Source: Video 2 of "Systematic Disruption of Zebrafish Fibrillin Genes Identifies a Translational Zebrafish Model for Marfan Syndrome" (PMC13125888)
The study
The authors disrupt the three zebrafish fibrillin genes with CRISPR/Cas9 and examine how the heart and blood vessels develop and function in the mutants.

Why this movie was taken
It belongs to a set of four comparing the caudal vein in wild-type and fbn3 mutant embryos, with cardiac contraction either left intact (1% DMSO, the solvent control) or inhibited (10 mM BDM, a myosin inhibitor). This file is most likely the wild-type embryo in DMSO. It is a single fluorescence view of the caudal vein region. Green is listed as Tg(kdrl:GFP), a reporter of endothelial cells. Unsure: the match rests on file order, so the BDM-treated wild type (Video 1) is possible, and the frames alone do not confirm the green marker. The stage is given as 2 dpf in the title but 24 hours postfertilization in the description. No clock or scale bar is visible in the two frames seen; frame interval unknown.

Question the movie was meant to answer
What do the caudal vein's shape and width look like in this embryo, and does anything in or around it move?

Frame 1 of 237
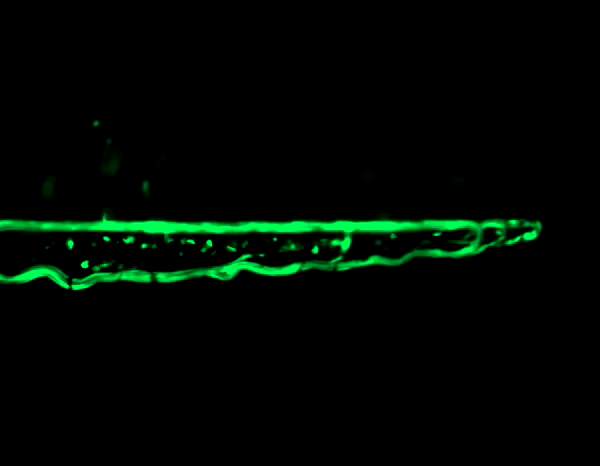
This is the tail circulation of a zebrafish embryo. The signal probably comes from blood cells, not from the vessel lining that the listed kdrl:GFP marker would show, because the vessels dorsal to the artery hold only a few separate faint cells and no continuous wall outline. The straight vessel nearer the body axis is probably the caudal artery, which normally carries blood tailward; the undulating ventral vessel is the caudal vein, which returns it. The two meet in looping channels near the tail tip, and a slender branch joins them farther forward. The bright spots between them are probably cells in the venous plexus, either passing through or lodged there.

Fibrillins build microfibrils that hold vessel walls to surrounding matrix, and in earlier work zebrafish lacking a fibrillin-2 gene formed a cavernous tail vein. The heartbeat loads these walls with pressure and shear, so blocking myosin with BDM asks whether an abnormal vein depends on that load.

Here the vein's column of cells is already narrow and almost continuous, not a ballooned cavity. It bends repeatedly, whereas the artery is straight. The dimmer line within it in places is probably a gap between streams of cells, so the wall and full width are not shown. A few sharp gaps look more like overlying pigment than ruptures. One frame cannot show whether blood is flowing, so it cannot separate DMSO from BDM.

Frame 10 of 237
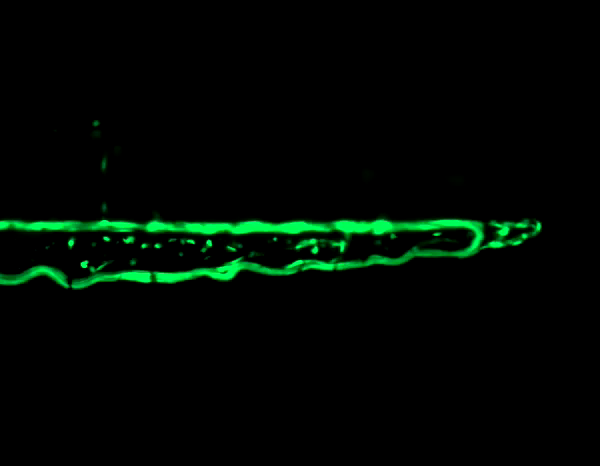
Blood is circulating through the tail, and the signal behaves like moving blood cells. Faint streaks come and go along the thin paths dorsal to the artery, probably intersegmental vessels carrying occasional cells, and parts of the artery, vein and tail-tip loops fill and empty, while most spots between the vessels hold still. An endothelial reporter should outline those branches steadily, and a focus shift would have altered the static spots too. The parallel bright edges in the vein are therefore probably streams of cells, so the narrow vein traces the perfused channel, not its full width.

The tail-tip loop is a smooth line early in the interval but breaks into separate beads later, and the artery also becomes lumpier. Fast cells blurring during systole and slower cells resolving in diastole would explain this, but a single swing cannot establish a heartbeat.

Flow favours DMSO over effective BDM block. The stationary spots could be cells lodged in the caudal hematopoietic tissue. The vein's bends and fixed gaps persist; overlying pigment may cause the gaps.

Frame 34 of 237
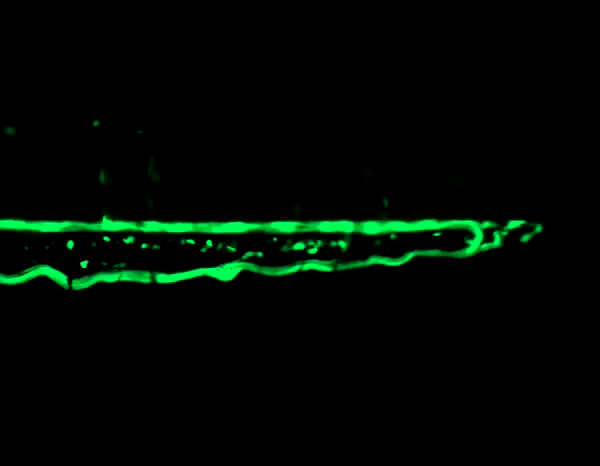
The heart is probably driving pulsatile flow through the tail: twice in this interval the artery and the tail-tip loop turn smooth together, then break into separate clumps and beads, with the smooth states about 12 frames apart. That repeat strengthens the systole–diastole explanation from the last note, although the unknown frame interval prevents a rate in beats per minute. It also makes effective BDM block less likely.

Flow is much slower in the side branches. Dorsal to the artery, near the tail tip, what looks like one cell drifts steadily ventrally through nearly two beats. Blood descending this way suggests a venous intersegmental vessel; in the zebrafish trunk such vessels lose their aortic connection and drain to the vein instead [PMC6737902]. In the plexus, some cells shift or change brightness around spots that stay put, and the connecting branch fills and then fades. Some of those channels are therefore perfused slowly, while the fixed spots remain probably lodged cells.

The vein's stream sometimes splits into parallel strands, but its narrow, bent course and fixed gaps persist, with no sign of ballooning.

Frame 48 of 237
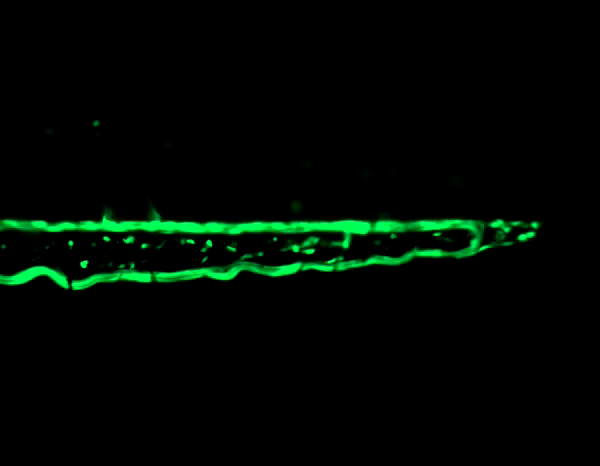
The heart sends another pulse through the tail, and its effect now shows in the side branches. The artery's clumped cells blur into an almost unbroken stream, the distal loop becomes a smooth line, and both then break up again. During the same surge, faint cells dorsal to the artery climb faster in two intersegmental vessels, having barely moved beforehand; in one, another cell then leaves the artery. These are probably arterial segments fed by aortic pressure. A neighbouring vessel carries a streak ventrally toward the artery, so it is probably venous. The descending cell near the tail tip disappears into the artery's glare, leaving its suspected bypass to the vein untested.

Below, a plexus tributary empties into the vein: its cells slide ventrally and forward, stretch into the venous stream, and fainter cells follow. Some interior spots are therefore passing cells; others stay put.

The vein keeps its narrow perfused path and bends through the pulse, with no visible ballooning.

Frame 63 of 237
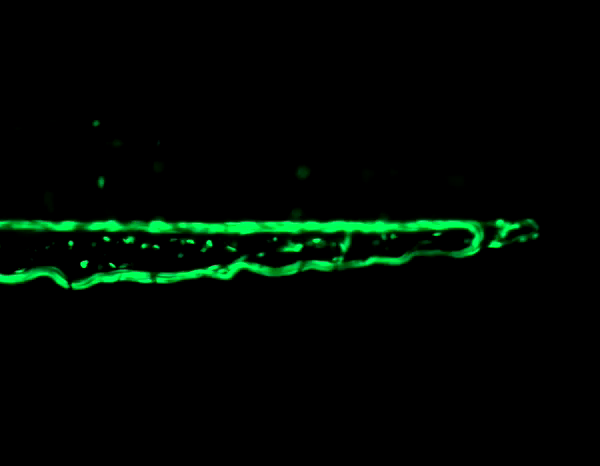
The heart drives another pulse: the artery's clumps merge into a smooth stream, then separate again as flow slows. Two dorsal vessels probably feel that pulse as arterial intersegmentals. In the more anterior one, a cell held at the artery breaks away during the surge, climbs quickly as a streak, then slows into a compact spot. The other's faint cell climbs with the surge and then nearly stops, while a neighbouring vessel carries cells ventrally, strengthening its venous identity.

The route between the two kinds of vessel also shows. At the anterior end a faint cell moves tailward along the dorsal side, probably in the dorsal longitudinal vessel, then turns down the most anterior intersegmental vessel and descends toward the artery.

In the neighbouring venous vessel, just after one descending cell merges with the artery's glare, a short stream appears beneath, slightly tailward, entering the plexus and slowing there. It may be the same cell passing beside the artery on its way toward the vein, although a cell leaving the artery would look similar.

The tail-tip channels also fill into more continuous loops. The vein's bent, narrow perfused path barely changes, so the pulse produces no visible ballooning.

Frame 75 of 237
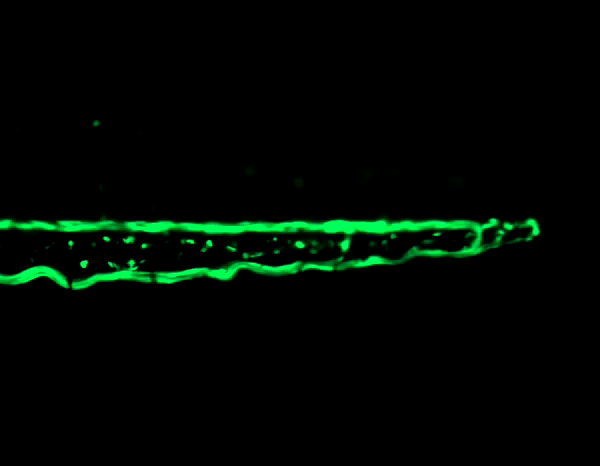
Another heartbeat sweeps the tail: the artery's clumped cells fuse into a smooth stream, then separate as flow slows. The surge reaches the dorsal arterial branches. The anterior cell stretches into a rising streak, then shortens and fades high in its vessel. Nearer the tail tip, a cell waiting beside the artery jumps dorsally, then creeps.

The suspected venous bypass gains support. The faint cell in the most anterior intersegmental vessel reaches the artery, and a short stream appears beneath it within about three frames, displaced slightly tailward and heading into the plexus. The sequence recurs in more than one venous vessel, but the artery's glare still hides the crossing.

The plexus drains slowly meanwhile. One faint cell slips ventrally and forward into the vein, while others gather just dorsal to it, probably in a slow tributary. At the tail tip, cells redistribute from the main turn toward the more distal loops. The vein's perfused path keeps its width and bends.

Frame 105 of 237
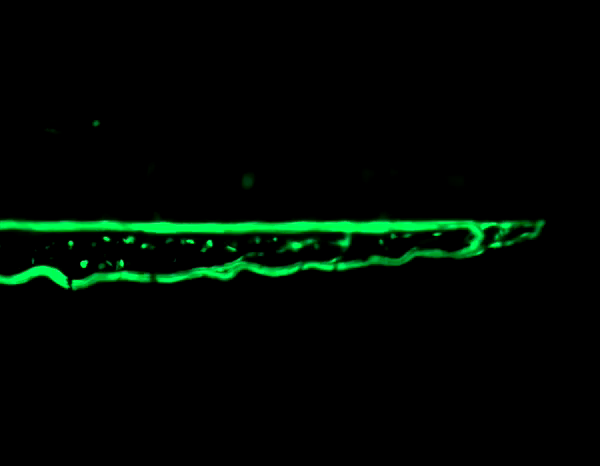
The plexus is now visibly linking the artery's connecting branch to the vein. The bright cell that had been nearly stationary just ahead of that branch drifts forward and fades. Cells then extend forward from the branch and join into a stream behind it, so pressure in the branch probably feeds this channel. Farther forward, cells gathered above the vein slip into it as a thin tributary stream. Whether the two channels connect is not clear.

The venous bypass gains its best evidence. In a mid-tail intersegmental vessel, one cell descends steadily to the artery. A short stream then appears beneath, slightly tailward, followed by a cell in the plexus where none had been, while another descends behind. A more anterior vessel repeats the pattern. Passage beside the artery is now the likelier reading, although its glare still hides the crossing.

The artery alternates between smooth and clumped several times, so the heart keeps beating. The vein's perfused path retains its bends and width.

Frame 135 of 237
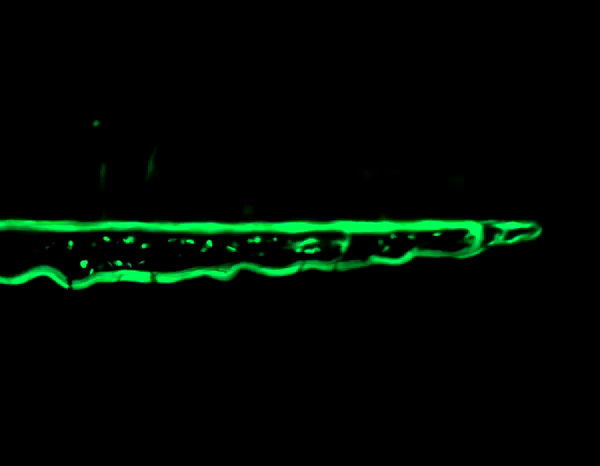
The venous bypass now has nearly complete evidence. In the mid-tail intersegmental vessel, one cell descends, faster with the surge and slower as it nears the artery, and touches the artery's dorsal edge. A short stream then emerges beneath about six frames later, slightly tailward, while the artery's clumps have parted, and a cell joins the plexus just behind an earlier one that has crept forward. Another follows from above. At the anterior end a cell moves tailward along the dorsal longitudinal vessel, descends its venous vessel to the artery, and a stream again emerges beneath. The one-for-one order fits venous drainage past the artery, though the crossing itself is still hidden.

Within the plexus, cells ahead of the connecting branch spread into two strands around a dark centre, probably parallel channels flanking an unperfused tissue island. Farther forward, the tributary delivers its queued cells into the vein and then nearly empties, so this path is fed intermittently.

The artery goes from smooth to clumped twice, ending smooth. Cells twice leave it into the anterior arterial intersegmental vessel and stretch dorsally during the following surges, confirming pulsatile feeding there. The vein's perfused path stays bent and narrow, with no ballooning.

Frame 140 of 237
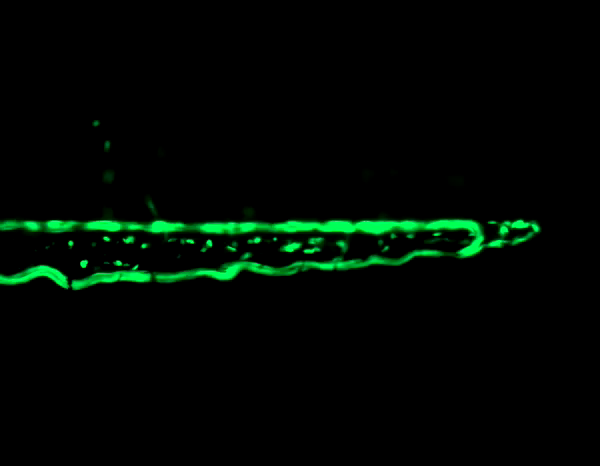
The heart's surge has just passed, and the tail's branches are slowing at different rates. The artery's smooth stream breaks into clumps and the distal loop into beads, while a dense group of cells rounds the main turn toward the vein. In the anterior arterial intersegmental vessel, the climbing cell shortens from a streak to a spot as its advance slows, and fainter cells follow. In the neighbouring vessel, a cell keeps descending without slowing, consistent with venous drainage buffered from the pulse. A short stream appears beneath the artery before that cell arrives, so it must be an earlier cell or arterial outflow.

Ahead of the connecting branch, the upper strand's cells gather and creep forward while the lower ones stay put. I therefore soften the last note: only the upper channel shows flow here. Farther forward, a faint cell stretches into a tributary meeting the vein's crest. The vein's cells split into strands, but its perfused path keeps its shape.

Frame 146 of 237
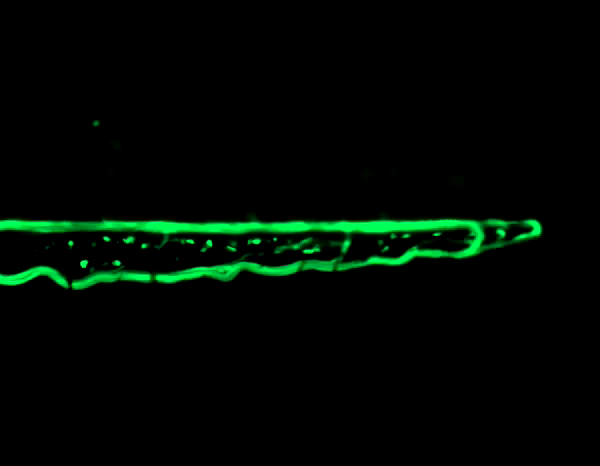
The heart delivers its next surge, and the slow side channels speed up with it. The artery's clumps and the distal loop's beads merge into smooth streams, and the connecting branch fills from artery to vein. Just ahead of it, the upper strand's gathered cells stretch into thin forward streaks while the lower cell stays put. This supports arterial pressure driving the upper channel. A cell above the vein's crest also draws out and drains in.

In the anterior arterial intersegmental vessel, a following cell climbs and accelerates. Its neighbour's descending cell reaches the artery's dorsal edge, disappears, and is followed by a curved stream beneath, slightly tailward. That fits the bypass again, although arterial outflow during this surge could look the same.

One rounded cell between the distal loop's limbs barely moves but changes shape, so it is probably snagged or in a poorly driven cross-channel. The vein's stream parts around a small dark island at its ventral bend, but the perfused path does not visibly widen.

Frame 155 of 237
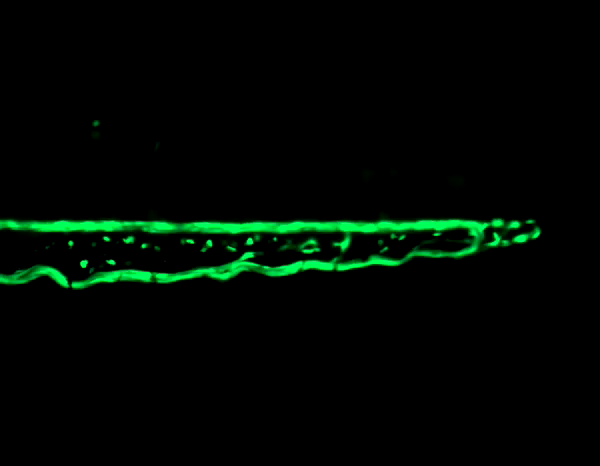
The heart's surge subsides, and the artery's smooth stream breaks into clumps as the distal loop separates into beads; by the end the artery is partly smooth again, perhaps as the next surge begins. In the anterior arterial intersegmental vessel, a cell climbs to just below a fixed spot and nearly stops, while another cell leaves the artery behind it.

The mid-tail bypass repeats under more telling conditions. A cell at the artery's dorsal edge disappears, then a short stream emerges beneath, slightly tailward, while the artery is clumped and slow. Low pressure makes arterial outflow less likely, though the crossing remains hidden. Nearby, cells gather above the vein's crest and then merge into its stream, so this plexus channel probably drains that inflow.

Farther forward, one plexus cell creeps steadily headward just above the vein while its neighbour stays put, so even adjacent cells differ between slow transport and lodging. The vein's perfused path keeps its bends and width.

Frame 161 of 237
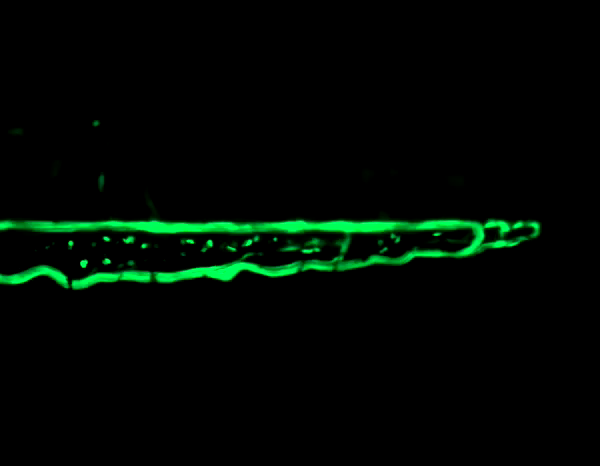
The heart delivers another surge that unloads the side channels. The artery and distal loop become smooth streams, then begin to break up again. In the anterior arterial intersegmental vessel, a cell leaves the artery as a streak and climbs quickly, shortening as flow slows. In the neighbouring venous vessel, what looks like one cell descends to the artery's edge, taking longer steps and stretching on the way, so this vessel may not be fully buffered from the pulse as I suggested earlier.

The tributary above the vein's crest drains its gathered cells into the vein and is left thin and dim. The connecting branch also loses its bright cells as the upper channel ahead of it spreads forward; the lower cell stays put. Farther forward, one plexus cell still creeps headward toward a fixed neighbour.

The dark island at the vein's ventral bend is sharp in the smooth stream at mid-surge, then fills by the end. It is therefore not simply a gap that opens when flow is slow; cells crossing in front of or behind a small fixed obstacle could hide it, as could closer packing of the stream. The vein's perfused outline barely changes.

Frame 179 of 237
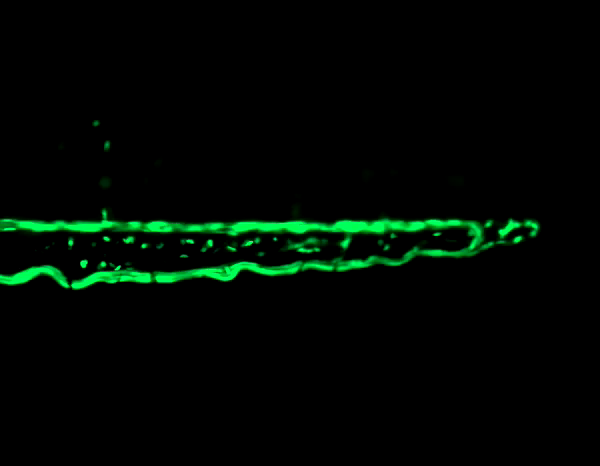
The heart drives another full pulse, and both suspected venous bypasses repeat. The artery's stream clumps, turns smooth, then clumps again.

In the venous vessel just tailward of the anterior arterial one, a streak reaches the artery's edge, and a short stream then emerges beneath, slightly tailward, while the artery is slow. At the anterior end a faint cell descends steadily to the artery, and during the surge a stream runs from beneath it onto a spot I called fixed. That spot then flickers at its ends, so it probably marks a lodged cell or a bend in a perfused draining channel.

In the anterior arterial intersegmental vessel, one cell keeps climbing; a second appears well above the artery during the surge and then slows, and a third barely leaves before flow drops.

The dark island at the vein's ventral bend returns twice in the same place, once in slow flow and once as the surge fades, which favours a small fixed obstacle. Thin transluminal pillars are known in this plexus and peak at about 36–48 hours [PMC10706262], but no wall is visible here to confirm one. The vein's perfused path keeps its overall width and bends.

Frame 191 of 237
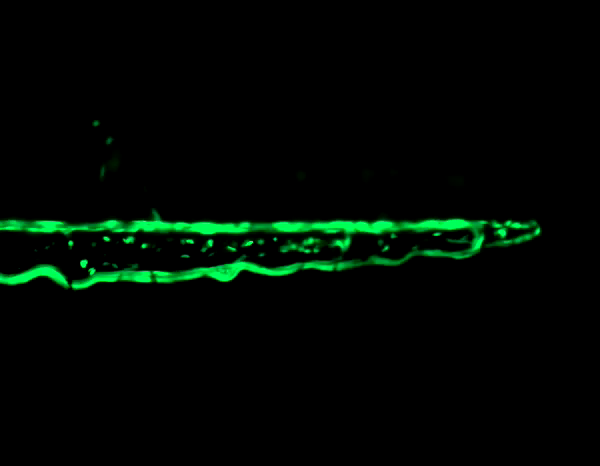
The heart delivers one full pulse, and the arterial and venous branches both answer it, though in opposite directions. The artery's clumps merge into a smooth stream and then separate. In the anterior arterial intersegmental vessel, a cell waiting at the artery stretches into a long streak during the surge, climbs well dorsally, then slows and shortens. In the neighbouring venous vessel, a cell descends throughout, taking its longest step and stretching during the surge, and reaches the artery's edge as flow slows. Drainage there is therefore continuous but still pulsatile.

Beneath the artery's anterior part, a small stream points at the lodged cell or bend as flow slows, repeating the suspected bypass, though I cannot firmly tie it to a descending cell.

The creeping plexus cell nears the fixed cell ahead of it, turns ventrally beside it and reaches the vein's edge, so this slow channel probably drains there. Ahead of the connecting branch, cells in both strands rearrange, so the lower one may not be stagnant as I proposed. The dark spot at the vein's ventral bend persists through the surge and is lost in the mottled slow stream afterwards, but the perfused outline does not balloon.

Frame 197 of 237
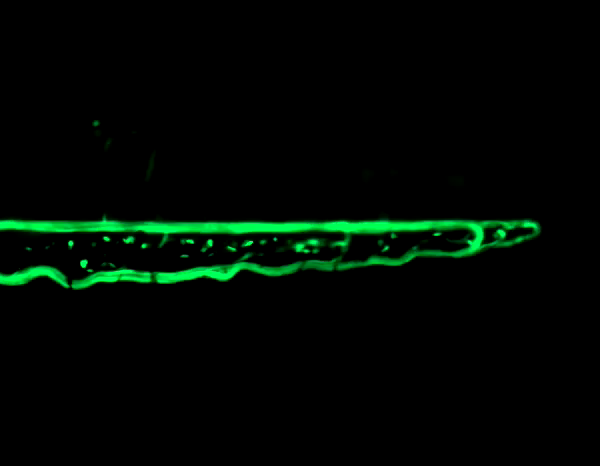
The heart delivers a fresh surge, and the bypass repeats within it in the venous vessel beside the anterior arterial one. While the artery is still clumped, a cell at its dorsal edge dims and a small bump appears directly beneath; as the artery turns smooth, a longer stream runs ventrally and forward from that spot. Outflow beginning before the surge favours venous drainage, although arterial pressure may lengthen it later. Higher in the same vessel, what is probably the next descending cell stretches into a streak, so the pulse does seem to reach this vein.

In the anterior arterial intersegmental vessel, cells climb slowly before the surge, and another then leaves the artery.

The creeping plexus cell breaks up at the vein's edge: its round body is lost, but a thin body remains wedged between the vein and the fixed cell. Most of it may have drained, or it may have been squeezed against that neighbour. Ahead of the connecting branch, cells form a ring around a dark centre and then bunch forward, supporting two channels around a small island. The ventral bend refills, yet the vein's perfused path neither widens nor straightens.

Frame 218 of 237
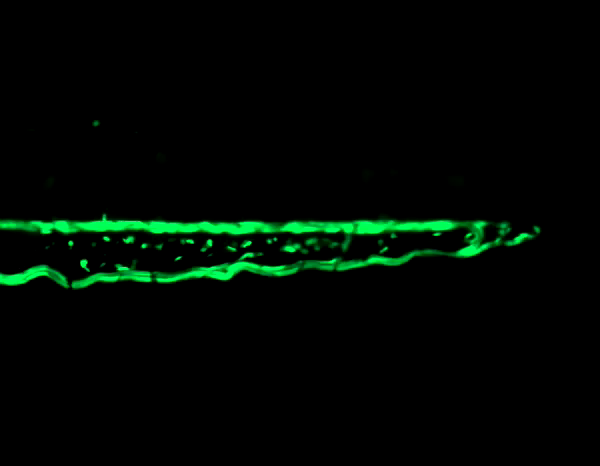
The heart drives one more surge, and the channels at the tail tip sort their cells differently afterwards. The artery's stream breaks into clumps, turns smooth, then clumps again. Between the distal loop's limbs, the rounded cell I called snagged stretches ventrally, and a chain of cells bridges dorsal to ventral limb, so this is probably a slowly perfused cross-channel. The distal loop's dorsal limb then thins out while cells collect in its ventral limb and behind the main turn, suggesting that fewer cells are entering, not that the vessel has closed.

In the anterior arterial intersegmental vessel, one cell leaves the artery, slows, then streaks upward with the surge. In the neighbouring vein, a cell reaches the artery's edge and lingers; a stream emerges beneath as the next cell descends, again consistent with bypass. A farther anterior vessel also carries cells ventrally.

Tributary cells drain at the vein's crest. The vein splits into strands in slow flow, but its perfused path keeps its bends without ballooning.

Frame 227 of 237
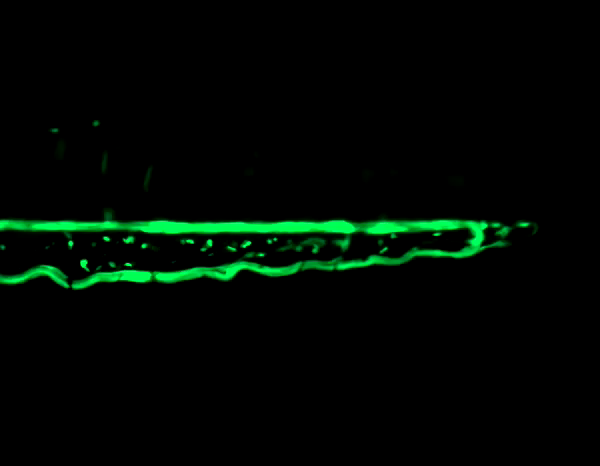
The heart's surge is flushing cells out of the distal tail-tip loop faster than the artery replaces them. The artery and main turn change from clumped to smooth, and the distal loop's ventral limb, full of beaded cells, empties toward the main turn. Only a faint arc then returns along its thinned dorsal limb, and the loop ends with less than half the signal it began with. This supports my view that the thinning reflects few cells entering. Mid-surge, faint streaks run headward from inside the main turn, then vanish, as they have intermittently before, so a small plexus channel probably leaves the turn there.

In the anterior arterial intersegmental vessel, a cell leaves the artery and climbs quickly, followed by another, while the neighbouring vein carries a cell ventrally. Farther anterior, a dorsal cell moves tailward along the body, stretching and shortening on the way, and a faint streak later appears just below it at the top of the most anterior venous vessel. It probably lies in the dorsal longitudinal vessel, which joins arterial and venous segments.

The stream onto the anterior lodged cell or bend appears, fades and returns. The vein's strands merge during the surge, but its perfused path keeps its bends without ballooning.

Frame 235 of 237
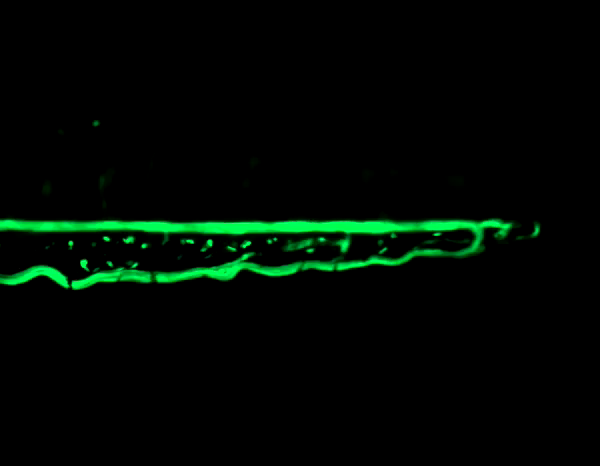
The heart's pulse ebbs and returns, and the small channel inside the tail-tip turn again carries cells. As the artery's stream breaks into clumps, a cell bulges from the turn's inner side and separates headward; when the artery turns smooth, faint streaks extend farther forward toward the vein. The turn therefore probably feeds a slow plexus shortcut that speeds up with the surge. The distal loop's ventral limb empties into the turn, and the surge sends only a short stream into its dorsal limb, so the loop stays nearly empty while the cross-channel between its limbs brightens. Blood cells are probably taking the shorter path for now.

The bypass repeats with a traceable cell in the venous vessel beside the anterior arterial one: it descends to the artery's edge as flow slows, and a short stream appears beneath, slightly tailward, during the surge, so arterial outflow remains possible. The most anterior venous vessel also carries a cell steadily ventrally, and faint cells begin descending in the mid-tail one.

Ahead of the connecting branch, clustered cells stretch forward again. The vein's perfused path stays narrow and bent, and the continuing pulsatile flow still favours DMSO over effective BDM block.

